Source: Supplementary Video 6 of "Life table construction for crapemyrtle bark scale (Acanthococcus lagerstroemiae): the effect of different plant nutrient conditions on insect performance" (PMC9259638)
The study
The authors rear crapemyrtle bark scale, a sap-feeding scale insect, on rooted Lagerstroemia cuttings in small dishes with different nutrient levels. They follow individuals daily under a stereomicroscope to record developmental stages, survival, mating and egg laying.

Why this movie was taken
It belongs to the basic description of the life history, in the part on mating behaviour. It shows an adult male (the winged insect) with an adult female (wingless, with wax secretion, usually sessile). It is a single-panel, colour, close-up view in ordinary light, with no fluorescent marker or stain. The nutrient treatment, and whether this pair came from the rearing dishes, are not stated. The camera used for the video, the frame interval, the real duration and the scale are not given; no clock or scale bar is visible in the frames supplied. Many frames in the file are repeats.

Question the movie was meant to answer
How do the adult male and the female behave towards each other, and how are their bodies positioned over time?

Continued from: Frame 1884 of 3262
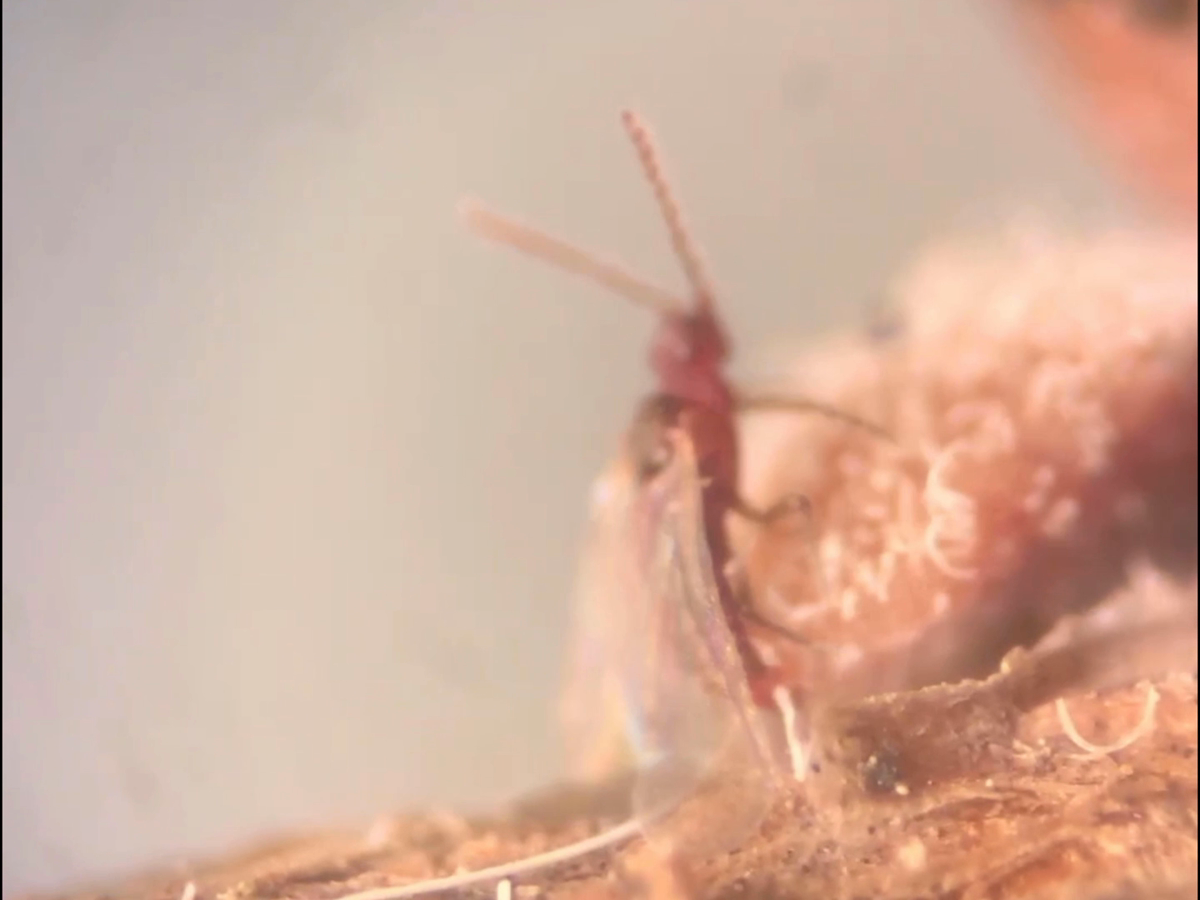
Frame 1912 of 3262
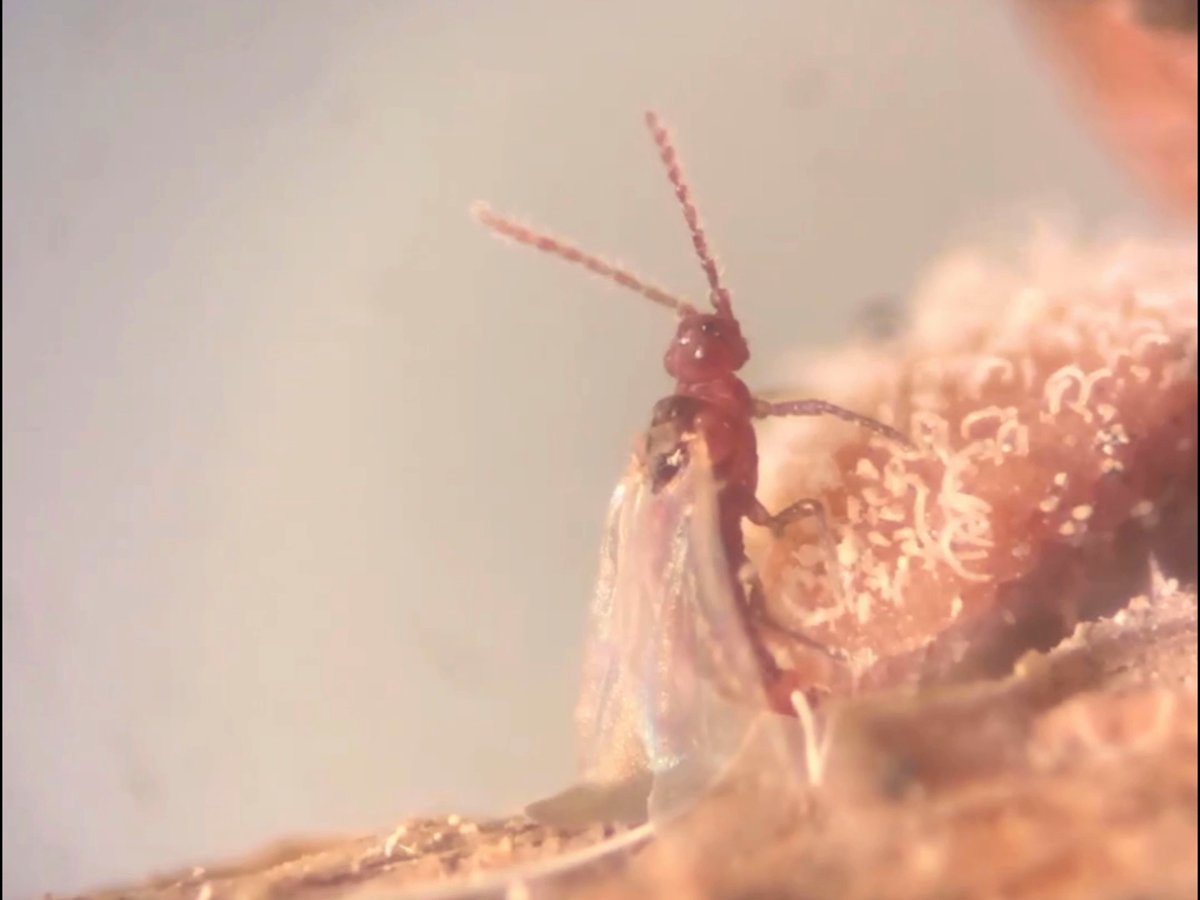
The male keeps his mating hold and neither insect visibly changes behaviour; his small displacement is shared with the female's wax and comes with refocusing from the near bark to the pair and briefly beyond.

The deeper focus shows more of how he braces. Below its sharp bend, his middle leg runs down into her curled wax, and his hind foot still ends at the low wax clump. A faint second line beside the front leg, clearest when focus passes deepest, is probably his other front leg. If so, he reaches onto her with both, which would steady him against rolling.

His abdominal tip stays low beside her, still partly behind the bark ridge, so insertion remains hidden. The pale strand next to it forks from almost the same point as his near tail filament, which supports my reading of wax rather than a penial sheath.

His beaded antennae, probably his main chemical sensors, stay raised off her. She shows no visible response.

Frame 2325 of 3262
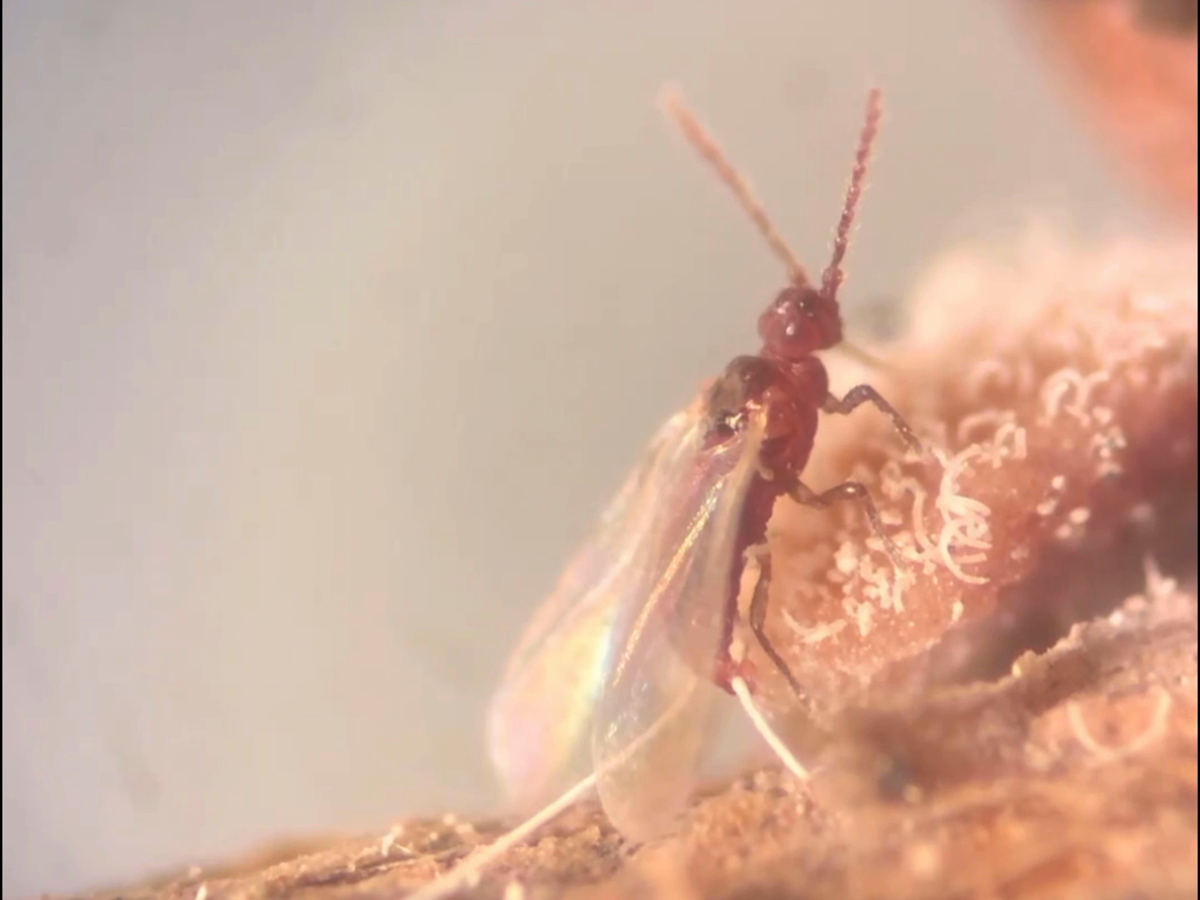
The male ends his long hold and draws his abdominal tip clear of the female's margin, so he is probably uncoupling or pausing to reposition. He first keeps his grip while his head sinks slightly and creeps toward her, then bends his near front leg, shifts his middle foot farther onto her wax and leans in. The release itself is abrupt: close to the end of the interval his head and thorax swing over her while his rear swings away, opening a gap. His front and middle legs probably pull his body forward, with the hind leg, now reaching lower toward the bark edge, helping to push.

The sequence shows a prepared change of stance rather than a slip, but not whether sperm was transferred. No penial sheath is visible at the exposed tip; it may be retracted, too fine or hidden.

His wings swing outward with the body turn, without fanning. The near tail filament's base moves while its end stays close to the bark, supporting passive dragging. The female's wax keeps its place beside the bark as he pulls free, so she is neither dragged along nor seen to spring back, resist or follow.

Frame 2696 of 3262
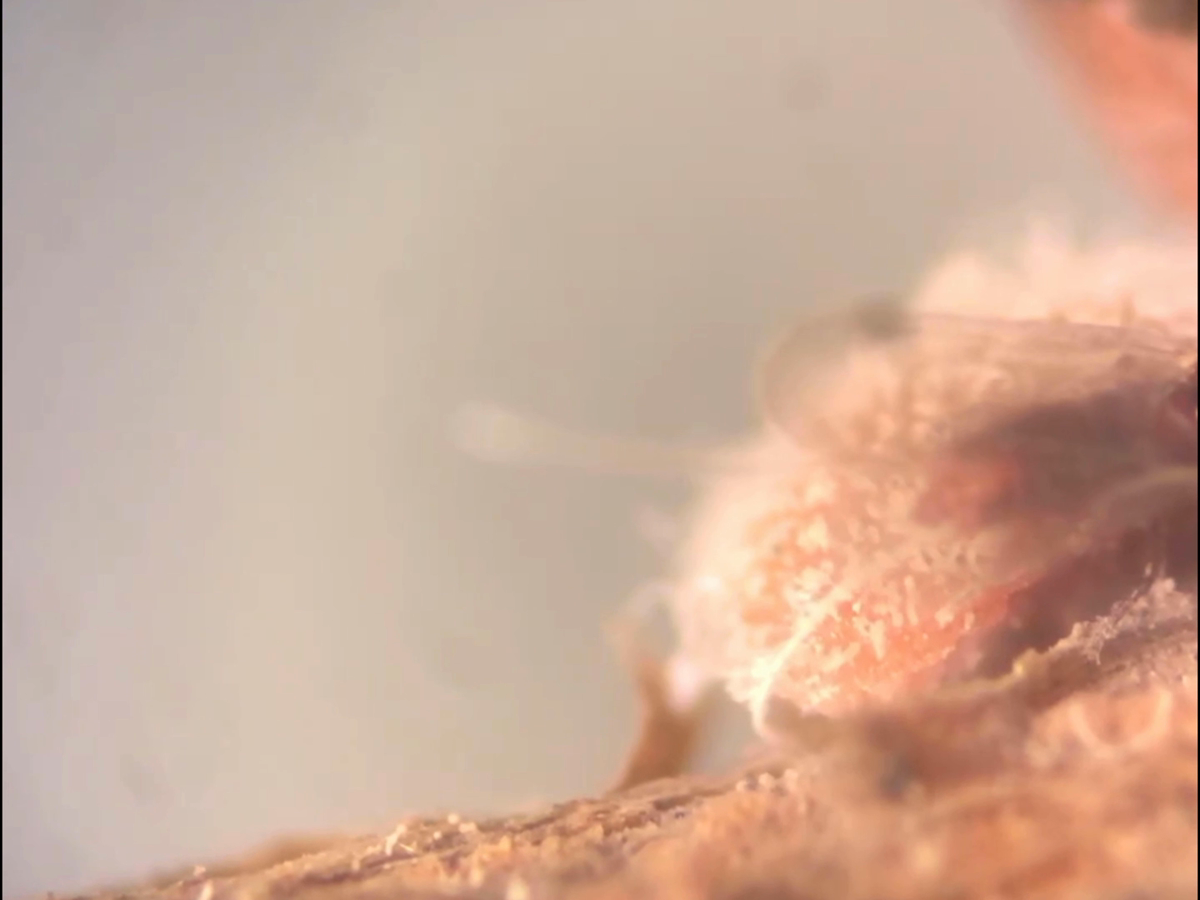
The male leaves the mating posture and walks onto the female's back, away from the end he had been holding, so uncoupling now looks more likely than a brief repositioning. He climbs in steps: his front leg reaches forward, re-bends and plants again in her wax as his thorax rises. After a near pause he advances quickly until his head and thorax pass out of view, then slows with his body almost level over her. His abdomen no longer returns to her margin, but whether sperm was transferred remains unknown.

He travels on his legs, with his wings laid back over his body and no fanning. His long tail filament lifts from the bark and levels with him like a stiff rod, strengthening the case for passive carriage.

His departure exposes her waxy end, where no penial sheath or sperm can be recognised. She neither moves off nor visibly resists. He may be leaving, guarding her or seeking another approach.

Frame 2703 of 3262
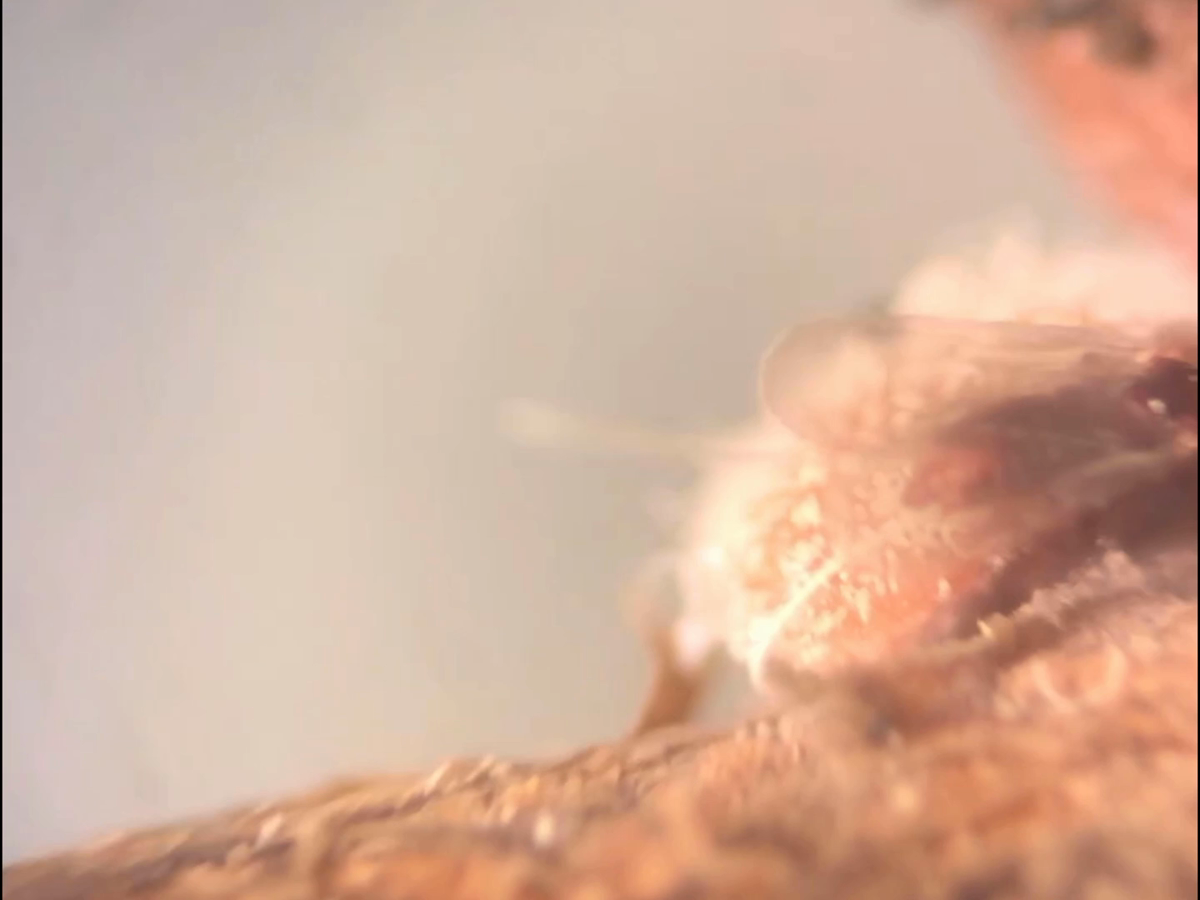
The male has probably paused on the female's back, or slowed to very small steps, after his quick advance; he neither leaves her nor returns his abdomen to the margin he held. His forewing tip stays over her waxy end, while the insects and bark shift by unequal amounts as the viewpoint changes, so most of the displacement is not walking. His projecting tail filament looks shorter, which could reflect a slight advance, but foreshortening explains it equally well because the wing tip does not advance with it.

Sharper focus shows the translucent wing lying flat and backward beyond a reddish area, probably his abdomen, so the wings are at rest, not preparing flight. His head stays out of view, so any antennal contact with her cannot be judged. She remains in place without visible resistance. Whether he is resting, guarding or departing stays open.

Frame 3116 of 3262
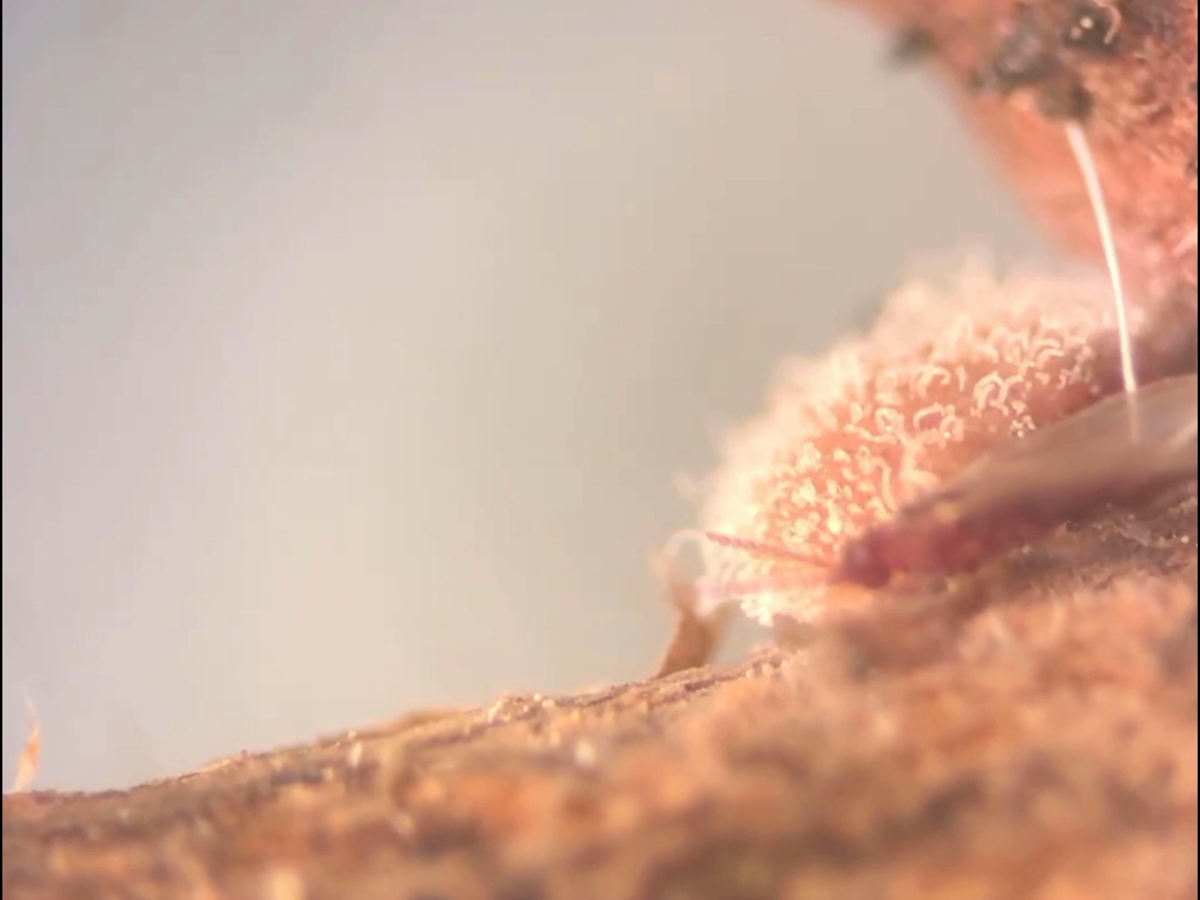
The male turns back toward the female's waxy end, the one he had held, so he is probably re-examining her or preparing another approach. After a near pause he pivots quickly: his tail filaments and wings swing up over her and round, while his head drops toward the bark and comes about. Having turned roughly halfway round, he walks more slowly along her lower flank, antennae spread forward past her wax. He probably uses them to pick up her scent or touch, although contact cannot be distinguished from overlap.

This weakens my earlier reading of his advance as possible departure; guarding, searching for her genital opening again, or simply passing by remain open. He is softer in focus than her curls, so he is on the near side of her, on her flank or the bark.

His wings fold back without fanning. One filament now bends steeply near the overhanging bark, perhaps deflected by it. The female stays put, and no renewed genital contact is seen.

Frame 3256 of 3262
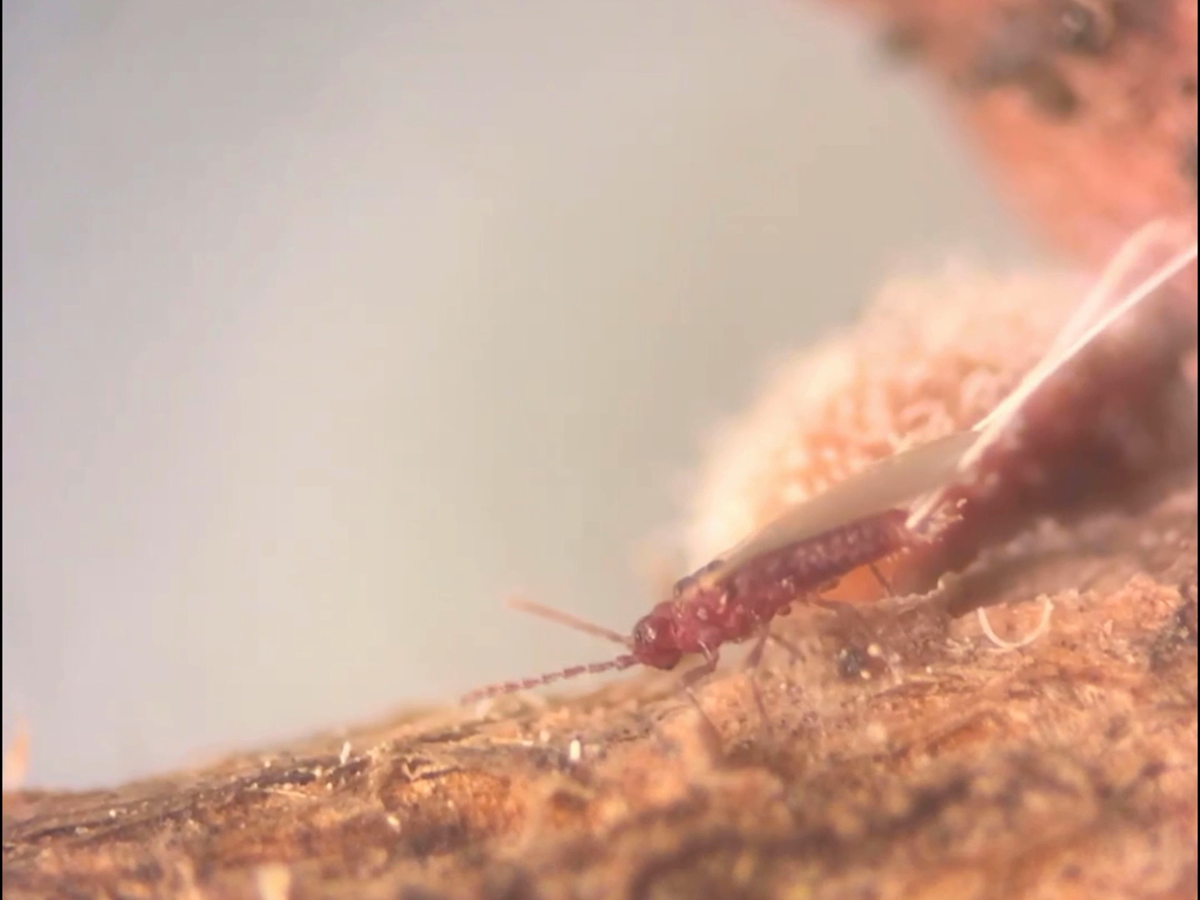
The male walks past the female's waxy end and on along the bark, so passing by or leaving now looks more likely than renewed mating. He first nearly pauses while one antenna lifts, then advances fairly steadily until his head is beyond her. His legs, now in focus, stand on the bark, settling my earlier doubt about whether he walked on her flank.

His abdomen lies straight behind him instead of curling toward her margin, so he is not in the earlier copulatory posture. One beaded antenna angles down close to the bark and the other is held up. He is probably sampling surface and air, although touch is not clear.

The steep tail filament swings back beside its partner as its base moves forward, supporting passive deflection by the overhanging bark. The pale projections at his exposed tip may be wax or setae, not a recognisable penial sheath.

The female stays put without visible pursuit or resistance. Whether earlier coupling transferred sperm remains unknown.

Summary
The winged male is already mounted when the movie opens; the female is wax-covered but not yet enclosed in a felted sac. Times are frame numbers only, since the real duration is unknown and many frames repeat. The authors label the scene copulation.

At frame 1 the male curls his abdomen so its tip meets her margin, probably at her rear, which is held clear of the bark with its pleated lower side showing. Her rear then sinks in two stages, a quick step at about frames 109–121 and a slow descent from about 331 to 700, carrying his tip with it while the bark stays still. He straightens nearly upright by 260 and holds that pose until about 2280, with slow leaning, slight settling and wing shifts but no visible thrusting. This fits prolonged coupling, but insertion and sperm transfer stay hidden.

He pulls free abruptly at about 2281–2293, climbs over her by 2696, turns back by 3116 and walks past her along the bark by 3256.

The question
The movie answers this partly. Positioning is clear: the male first stands curled against the female's raised end (frame 1), then props himself nearly upright with legs on her wax and abdominal tip at her margin (260 to about 2280), and afterwards walks over, around and past her. She is not motionless: her rear tilts down early in the hold. A raised abdomen being relaxed is likely, since a consenting mealybug female raises hers (PMC6780847), and in the study's companion movie a female's end is progressively exposed while a male walks over her. His weight tipping her is the alternative. She never withdraws, and does not visibly move when he leaves. The approach and any courtship precede the movie. Genital coupling is inferred from posture and the label, its duration cannot be measured, and one pair cannot establish what is typical.

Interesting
1. The female's rear sinks during the hold while the male's tip stays beside it. Raising may open access and lowering may follow once he is coupled. The movement is clear, its cause uncertain. Test: film females from the side before, during and after mounting, and compare live males with a dead male of equal weight placed on her.

2. The male returns past the female's end after separating, without resuming the mating posture. He might be guarding, re-examining her or leaving by chance. The path is clear, its purpose very uncertain. Test: track many males after separation, with and without rivals, and beside virgin or mated females.

3. The male's feet reach among her wax curls while he leans back and is carried by her tilt, so the wax may serve as a foothold. Contact is probable, grip a guess. Test: gently remove the wax from some females, compare slipping and hold time with sham-handled females, and image the claws by electron microscopy.

